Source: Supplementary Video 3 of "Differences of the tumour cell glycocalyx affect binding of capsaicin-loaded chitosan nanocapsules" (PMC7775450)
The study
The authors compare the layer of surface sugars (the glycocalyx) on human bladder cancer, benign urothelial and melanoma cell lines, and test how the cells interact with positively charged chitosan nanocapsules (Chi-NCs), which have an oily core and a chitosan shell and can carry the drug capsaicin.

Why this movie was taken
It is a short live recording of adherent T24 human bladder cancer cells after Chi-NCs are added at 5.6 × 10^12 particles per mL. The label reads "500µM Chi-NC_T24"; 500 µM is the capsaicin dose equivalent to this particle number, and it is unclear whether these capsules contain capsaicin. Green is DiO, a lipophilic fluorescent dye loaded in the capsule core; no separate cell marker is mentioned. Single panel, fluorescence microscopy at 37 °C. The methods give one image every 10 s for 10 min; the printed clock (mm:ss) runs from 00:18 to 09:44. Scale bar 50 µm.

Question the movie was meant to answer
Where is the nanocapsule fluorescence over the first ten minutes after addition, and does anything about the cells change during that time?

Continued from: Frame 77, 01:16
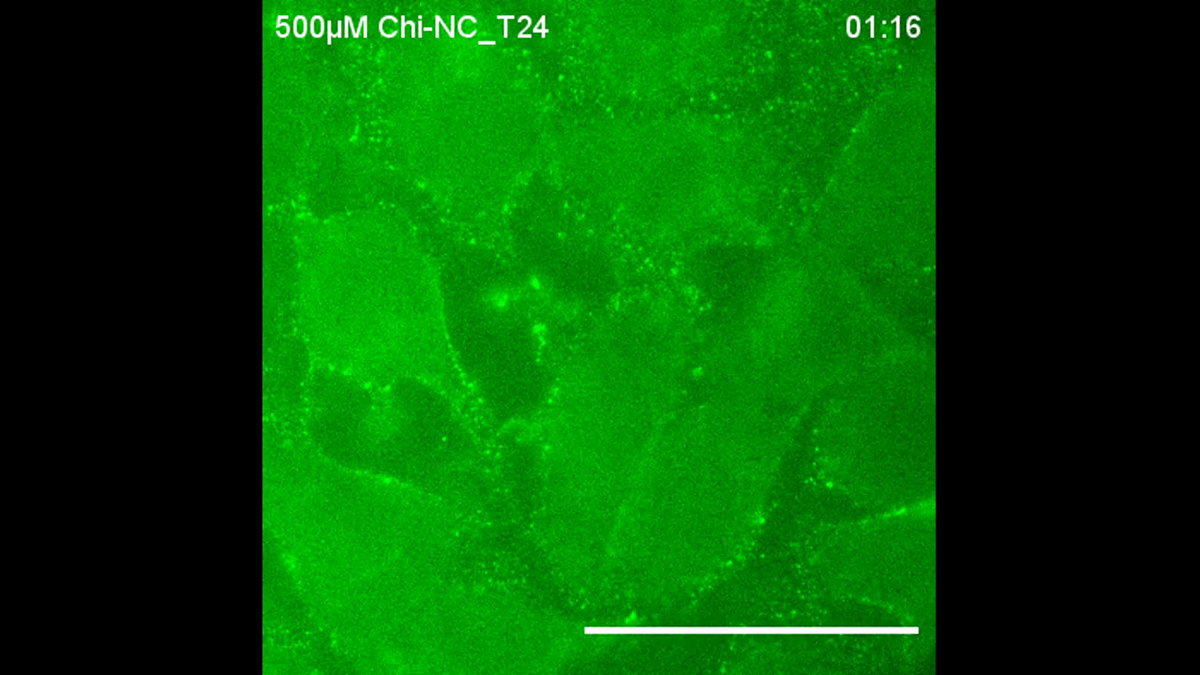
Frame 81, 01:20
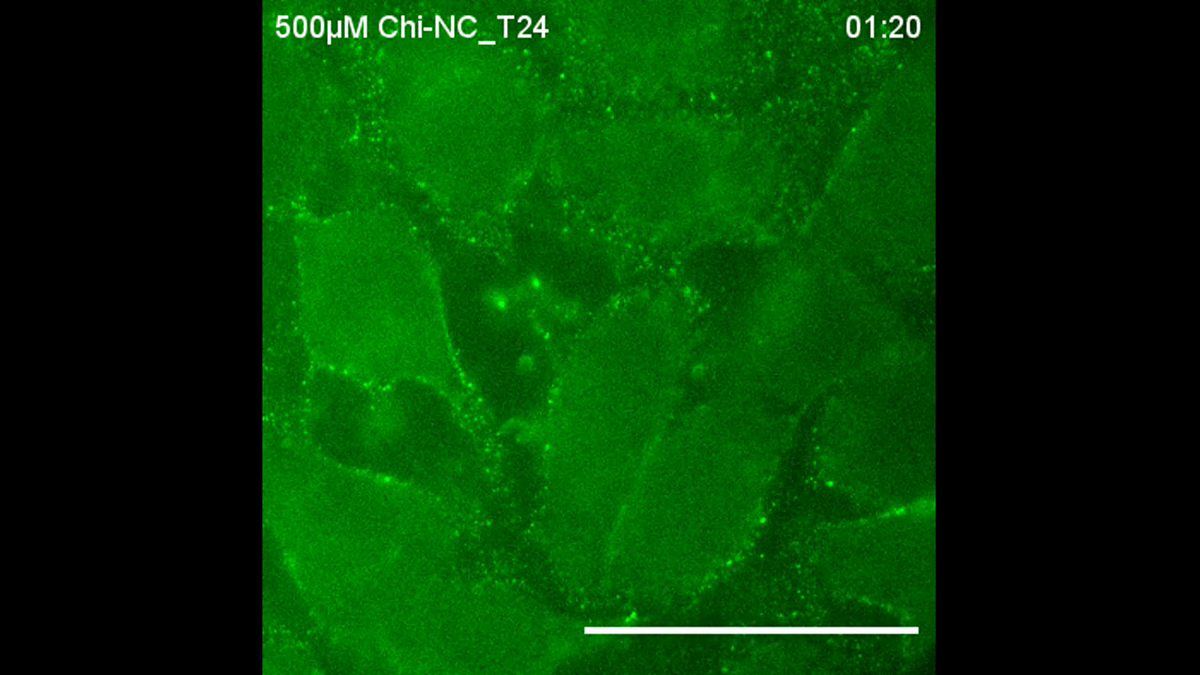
T24 cells keep their bound capsules at the margins while unbound cargo keeps moving past. DiO haze falls steadily each second over bodies and dark areas alike, so the beaded borders stand out better, but almost every bead was already there at 01:16. This is continued unmasking, with little new binding. The brightest cell dims too yet stays above its surroundings, leaving autofluorescence or membrane-associated DiO as explanations.

The clump that reached the beaded edge at 01:16 is gone from there by 01:17, so that contact probably did not hold, although it could have broken up or moved out of focus. A small particle over another dark area also vanishes by 01:17, and a blurred one appears over the first at 01:20. Capsules thus reach these areas without obviously staying, consistent with poorly adhesive gaps, or with thin cell regions below the focal plane. One larger particle between cells holds position while blurring into a ring, so not all large clumps are free. Cell outlines are unchanged.

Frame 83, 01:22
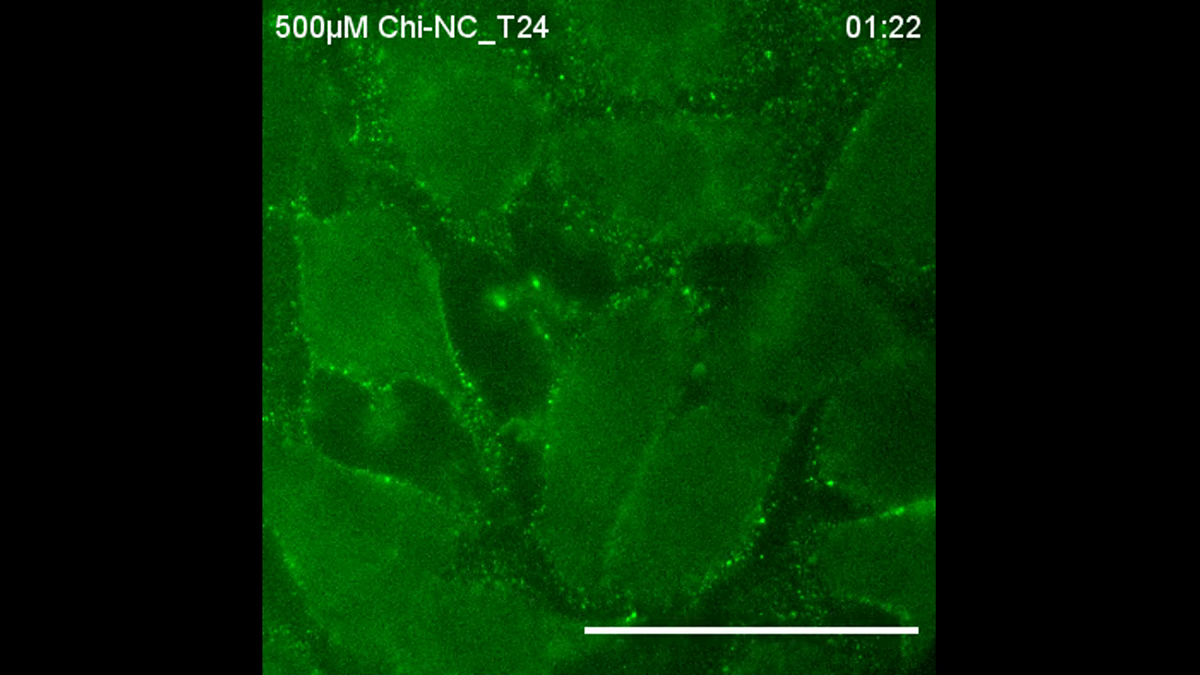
The capsules anchored at the T24 margins stay put while the diffuse light above them keeps falling. It falls at 01:21 and again at 01:22 over cell bodies and dark areas alike, yet about nine in ten puncta lining borders and junctions hold their places and none of their brightness is lost. A lower exposure would have dimmed the beads too, so the falling part is a separate layer: unbound capsules in the overlying fluid, or stray light. It drops by nearly the same step every second and equally across the field, where a plume mixing away should be patchy and slow down, so stray light may account for much of it and the haze is a poor measure of free capsules.

The blurred particle over the dark area at 01:20 is gone by 01:21, another visit without evident capture. Two brighter DiO bodies at the edge of that same area do hold position, with fainter signal between them and toward the neighbouring cell. They may be clumps on a thin cell process, so the area is not uniformly non-adhesive as my last note might imply. The ring-like particle between cells also remains.

Cell outlines are unchanged, and no inward movement of puncta is visible.

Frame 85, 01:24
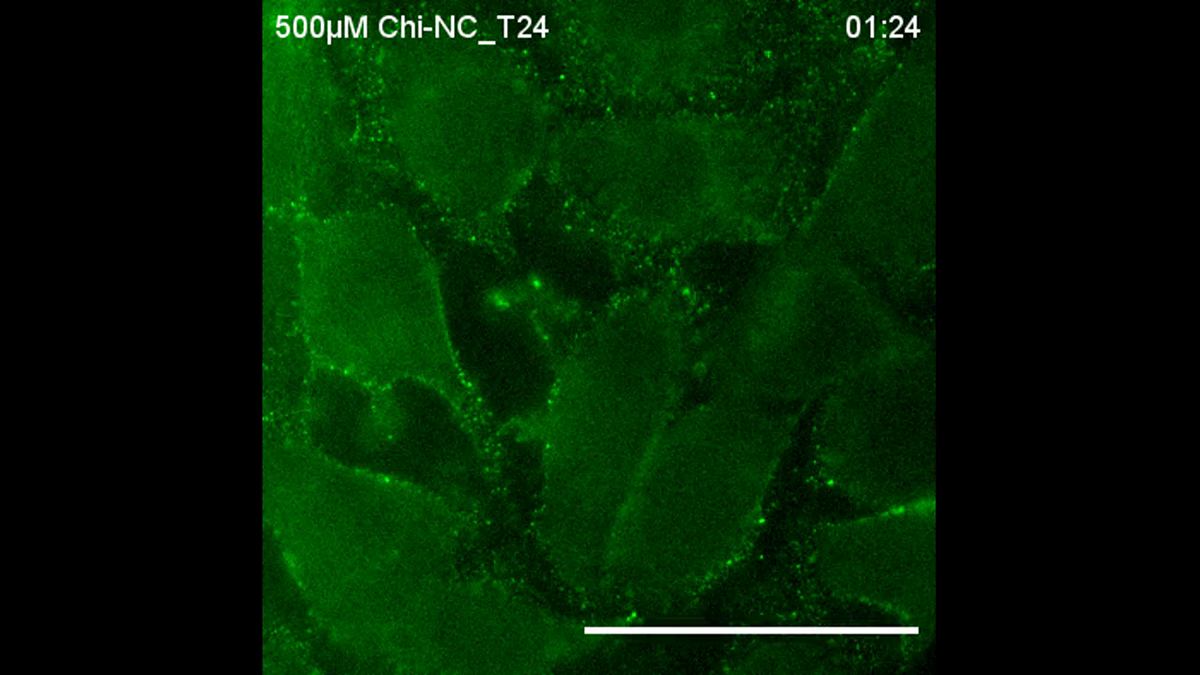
The T24 cells' anchored capsules stay put while the light over them changes in a way the cells do not cause. The haze falls across the field at 01:23 and keeps falling over most of it at 01:24. Along one edge, however, it brightens in that last second, as a smooth band with a straight margin that runs across a cell body and the ground beside it without following either. Drifting medium would hardly form so straight and sudden a front, so this is probably stray or uneven illumination. It strengthens the case that part of the earlier haze was also light from outside the capsules.

The beads along borders and junctions keep their pattern under both the fading and the returning light, as expected if the retained pool is independent of what lies above. The two larger DiO bodies in the dark area also stay attached.

The seam between two elongated cells stands out better as the background drops, but closely spaced surface capsules and DiO in membrane would look alike there. Cell outlines are unchanged, and no inward movement of puncta is visible.

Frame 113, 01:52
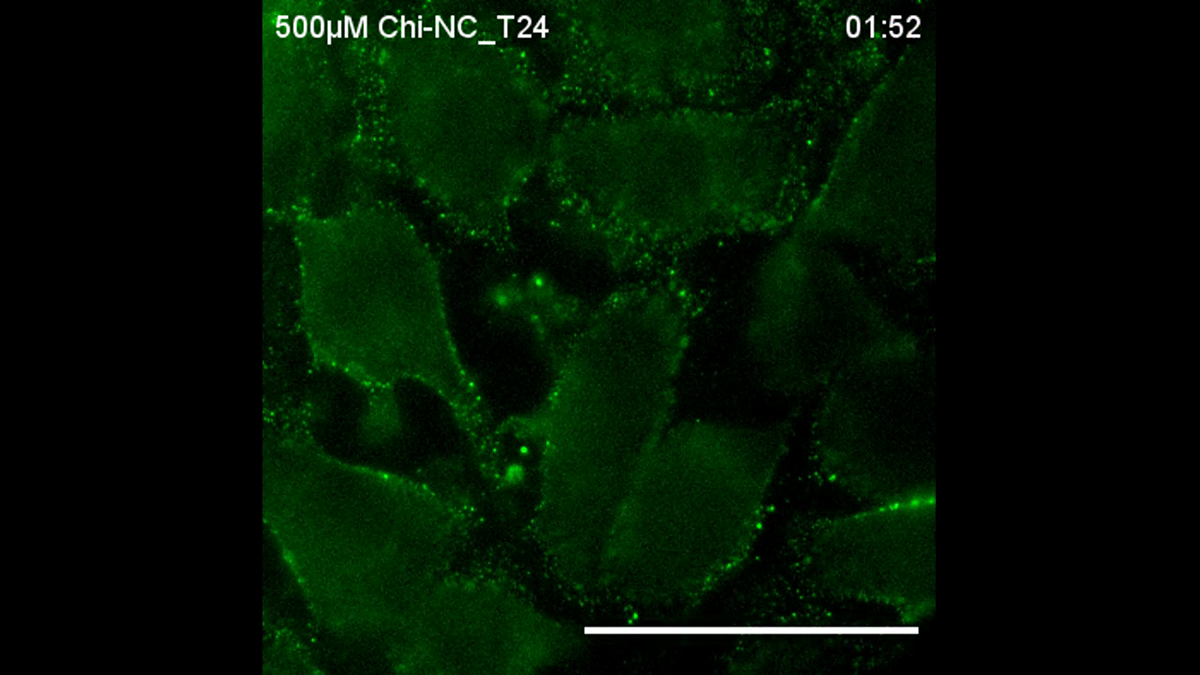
A gap opens quickly between two elongated T24 cells and a blurred neighbour, the first change in the cells themselves. To about 01:27 the space held cell-like diffuse signal around small dark patches. It empties between about 01:28 and 01:37, leaving a dark space at least 6 µm wide with a beaded flank on one elongated cell and an upper edge on the other. A strand near the middle fades a second or two after the signal on either side. Established dark areas elsewhere barely change size, and the signal falls to gap level while cell bodies keep theirs, so changing haze does not explain it. A thin margin pulled under tension and letting go would recoil at about this speed; a focus change of a thin sheet could look similar.

The band of edge light seen at 01:24 is gone by 01:25, and the long fall of the haze stops at the same moment, as expected of a lighting change. Capsules along the other borders stay anchored. A large DiO-rich body appears between two cells by 01:38 and stays to 01:52, far longer than earlier visitors, so it is probably tethered; a second lies beside it by 01:52. Neither shows internalisation, and no blebs are visible.

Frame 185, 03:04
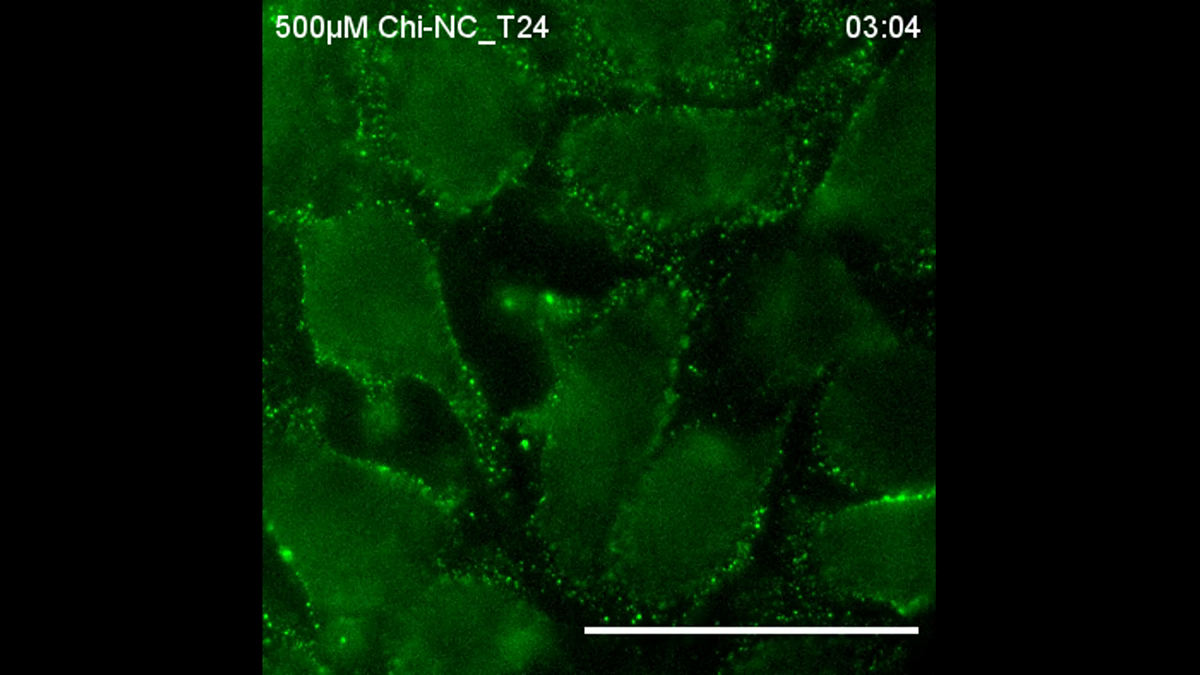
Several T24 cells now draw in their margins and round, probably by actomyosin contraction or loosening of adhesions. The cell above the central dark area has a ragged lower edge trailing puncta at 02:00. That edge then pulls in, and by about 02:25 it is a smooth beaded arc roughly 5 µm back. A punctum on its trailing tip travels about 6 µm toward the cell in the same 20 seconds, as a capsule anchored to a retracting fibre would. A dark cleft also opens between this cell and its oval neighbour. The lower elongated cell rounds its upper margin, while small lumps stand out on the other's flank, possibly early blebs or capsule clusters. The polygonal cell nearby keeps its outline and sharp beads, so a uniform focus shift explains this poorly, though tilt could contribute. Nothing here shows that capsules cause it.

The background dims to about 02:16, where gaps reach the display's dark limit, then rises. By 03:04 most bodies stand further above the gaps than at 01:38. Surface capsules, dye in membranes, or simply thicker, rounder cells could do this, so uptake remains unproven. One of the paired particles is gone by 02:04 while the other stays, so only one was evidently tethered. Marginal capsules persist elsewhere.

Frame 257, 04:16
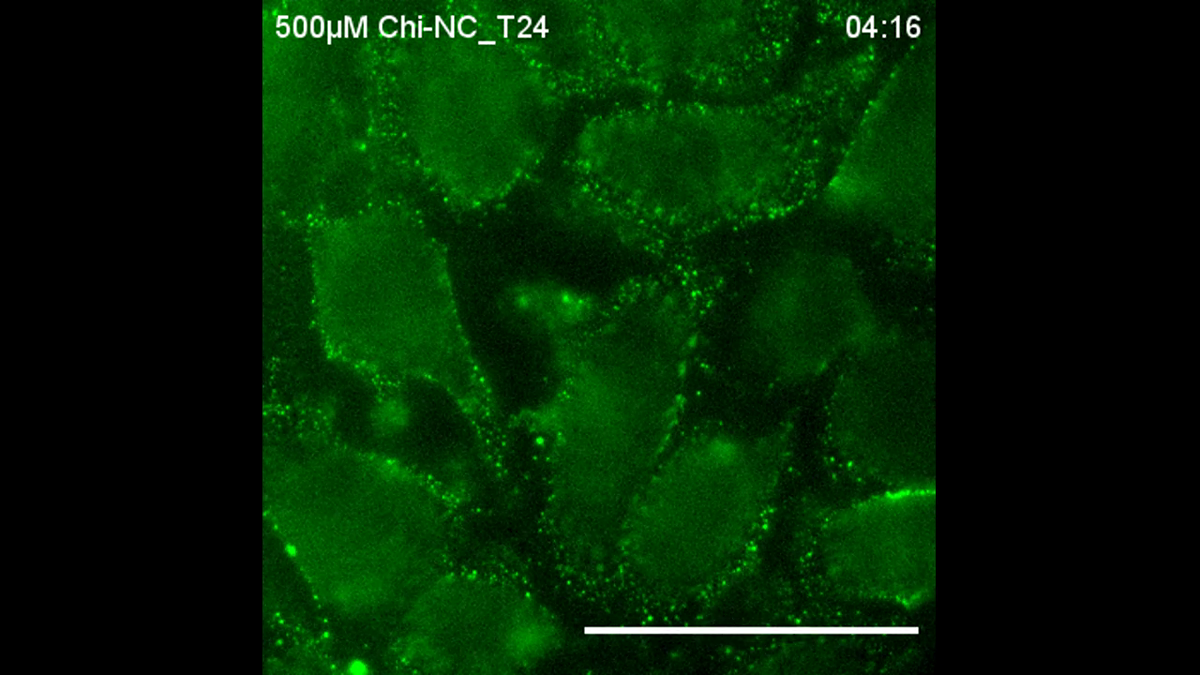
Rounding of the T24 cells continues, but slowly and only in some of them. At about 03:47 and again near 03:55 the whole layer jumps some 1.5 µm within a second or two and partly settles back, carrying cells and tethered particles together, so this is mechanical movement of the dish or stage and not migration. Judged against the polygonal cell, which keeps its outline and beaded edges, the blurred neighbour draws in its pointed corner by a few micrometres and becomes more compact. The cleft between the two elongated cells also opens slightly. Contractile tension or loosening adhesions could do this, though focus change remains possible for the blurred cell.

Capsules stay on the borders as cells shift, which supports attachment to cells, and fixed puncta have become somewhat more numerous. The paired DiO bodies beside the central gap persist too, and a large bright particle arriving by 03:16 remains near the lower cells, probably an adherent clump. A patch at the upper end of the lower elongated cell becomes more compact and brighter, but it could be a surface bulge or an out-of-focus cluster as easily as internalised capsules. Most cell bodies stand a little further above the gaps than at 03:04. The gain is diffuse, so it may reflect thickening cells or dye in membranes and does not show capsules inside.

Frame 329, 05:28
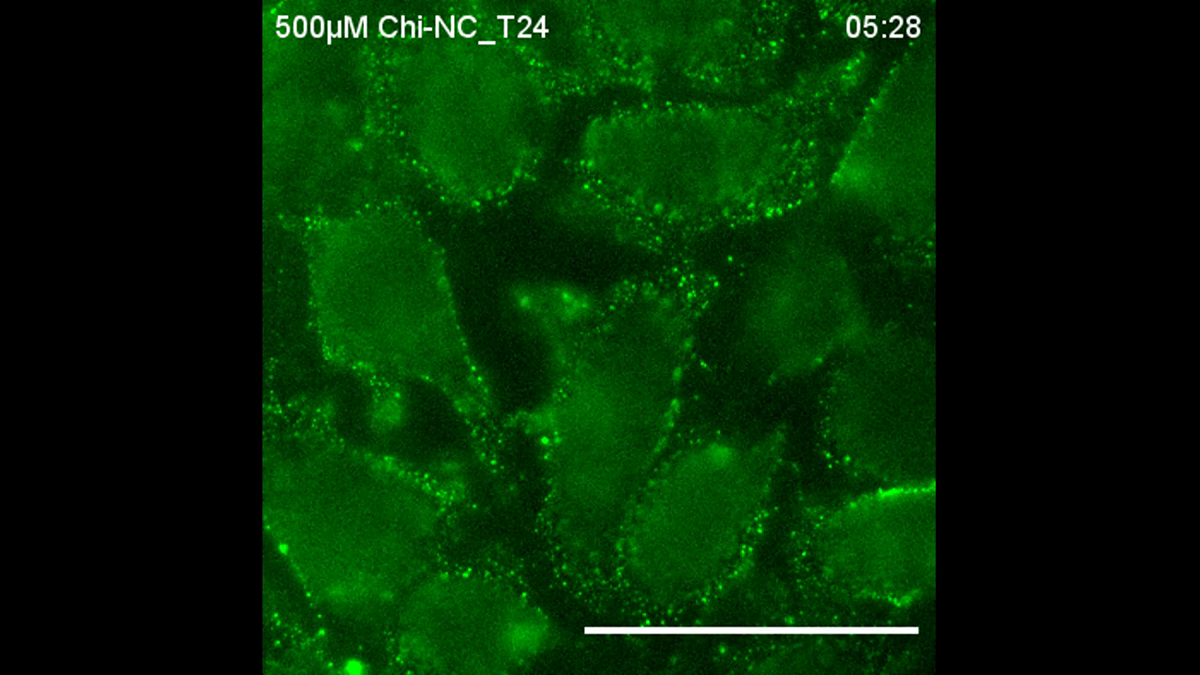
The T24 cells largely hold their shape over this minute, while the capsules on their borders stay attached. The layer shifts slightly, but not as one block: the lower cells move nearly 1 µm while the polygonal cell moves only about 0.3 µm in the same direction. The lower right part of the layer therefore closes slowly on the polygonal cell, which fits continuing contraction, though tilt or focus could account for movements this small. The pointed corner of the lower elongated cell also shortens slightly. Beads show better along that cell's cleft-facing side, either from new binding or sharper focus.

A large DiO-rich body roams around a beaded cell corner, moving several micrometres between 05:17 and 05:25, and is gone by 05:28. It was probably a passing clump that failed to anchor, since the small beads there persist. A smaller bright particle beside the upper elongated cell moves 1-2 µm toward that cell, perhaps carried by its margin.

The background dims until about 04:40, then recovers over bodies and gaps together, while the bodies' lead over the gaps stays about the same, so the recovery is not evidence of uptake. No perinuclear cluster or definite blebs appear.

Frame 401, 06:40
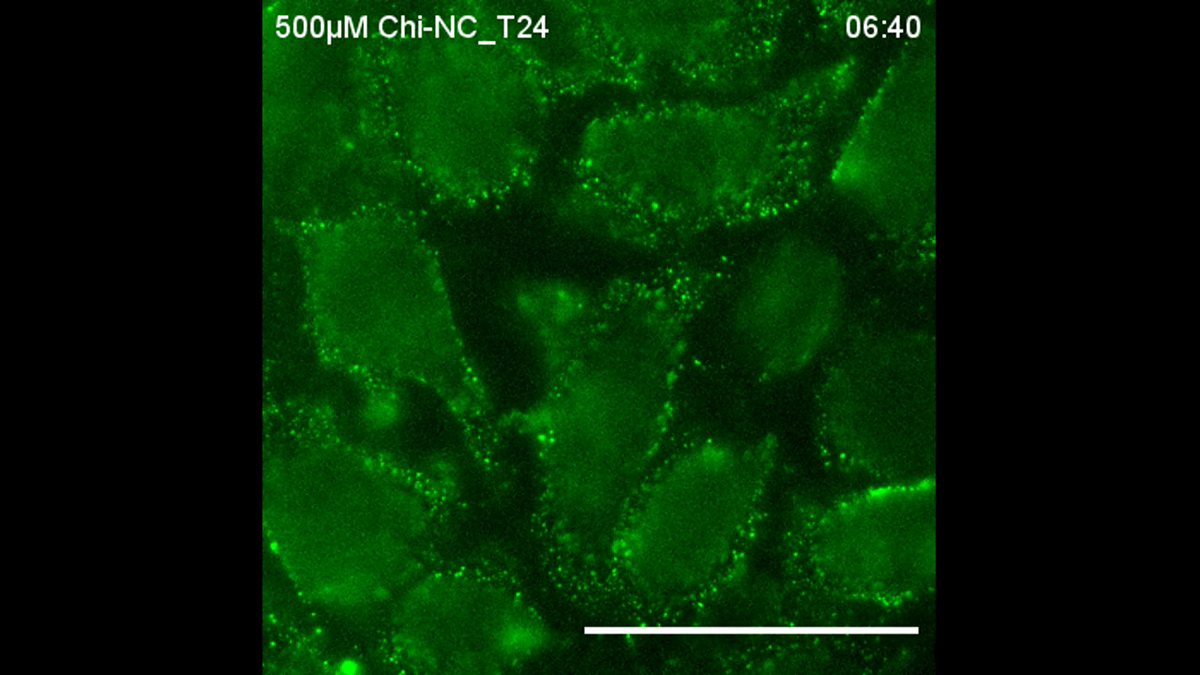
The blurred T24 cell beside the two elongated cells keeps contracting into a compact oval and loses its link to the neighbour on its far side. Its sloping shoulder toward that neighbour draws in by about 3 µm beyond the slight common drift, mostly by 06:04, and dark space separates them by 06:40. Tension overcoming weakened adhesions is likely. Its edge sharpens too, so focus contributes, but surrounding cells largely keep their shape, which favours a change in this cell. No capsule cause is shown.

A diffuse DiO patch appears at 05:52 on the lower elongated cell's cleft-facing flank, then resolves into a cluster of puncta that persists to 06:40. An arriving capsule clump that attached is plausible; surface bulging or early internalisation would look similar.

Elsewhere, marginal beads hold position relative to the cells. Cell bodies dim slightly with the background after 05:52, so DiO is not filling them.

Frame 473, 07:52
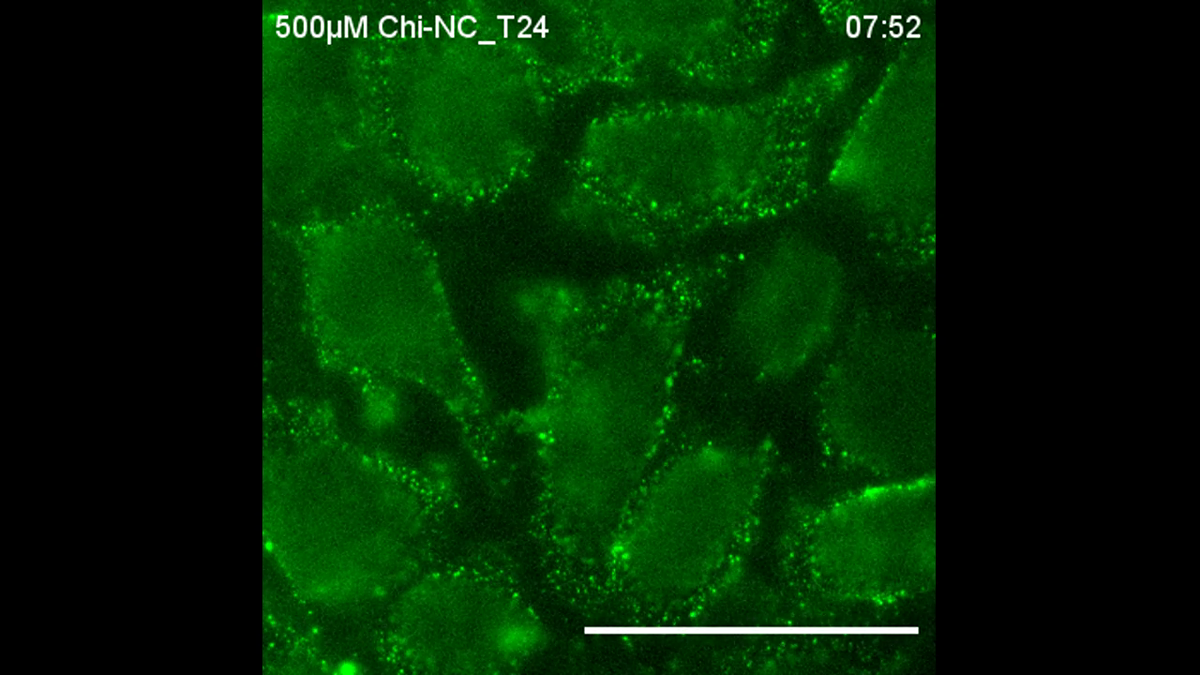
The T24 cells pause in this interval: their outlines stay nearly constant apart from about half a micrometre of common drift, and the cell that had contracted into an oval neither shrinks clearly further nor re-spreads. Its contractile tension and remaining adhesions have probably reached a new balance, so the earlier change looks limited rather than a spreading collapse of the layer.

Capsule attachment continues at a low level. A bright punctum appears by 07:04 beyond the beaded tip of the upper elongated cell, facing the oval one, and stays to 07:52. It may be newly bound or shifted from a spot nearby, perhaps on a thin process. Another DiO particle, in the gap between the lower cells, is seen only at 07:04, another visit without capture.

The cluster on the lower elongated cell's cleft-facing flank has now lasted over a minute without moving inward, which favours tethered capsules but does not exclude shallow uptake. Cell bodies show no sustained DiO gain, and no definite blebs appear.

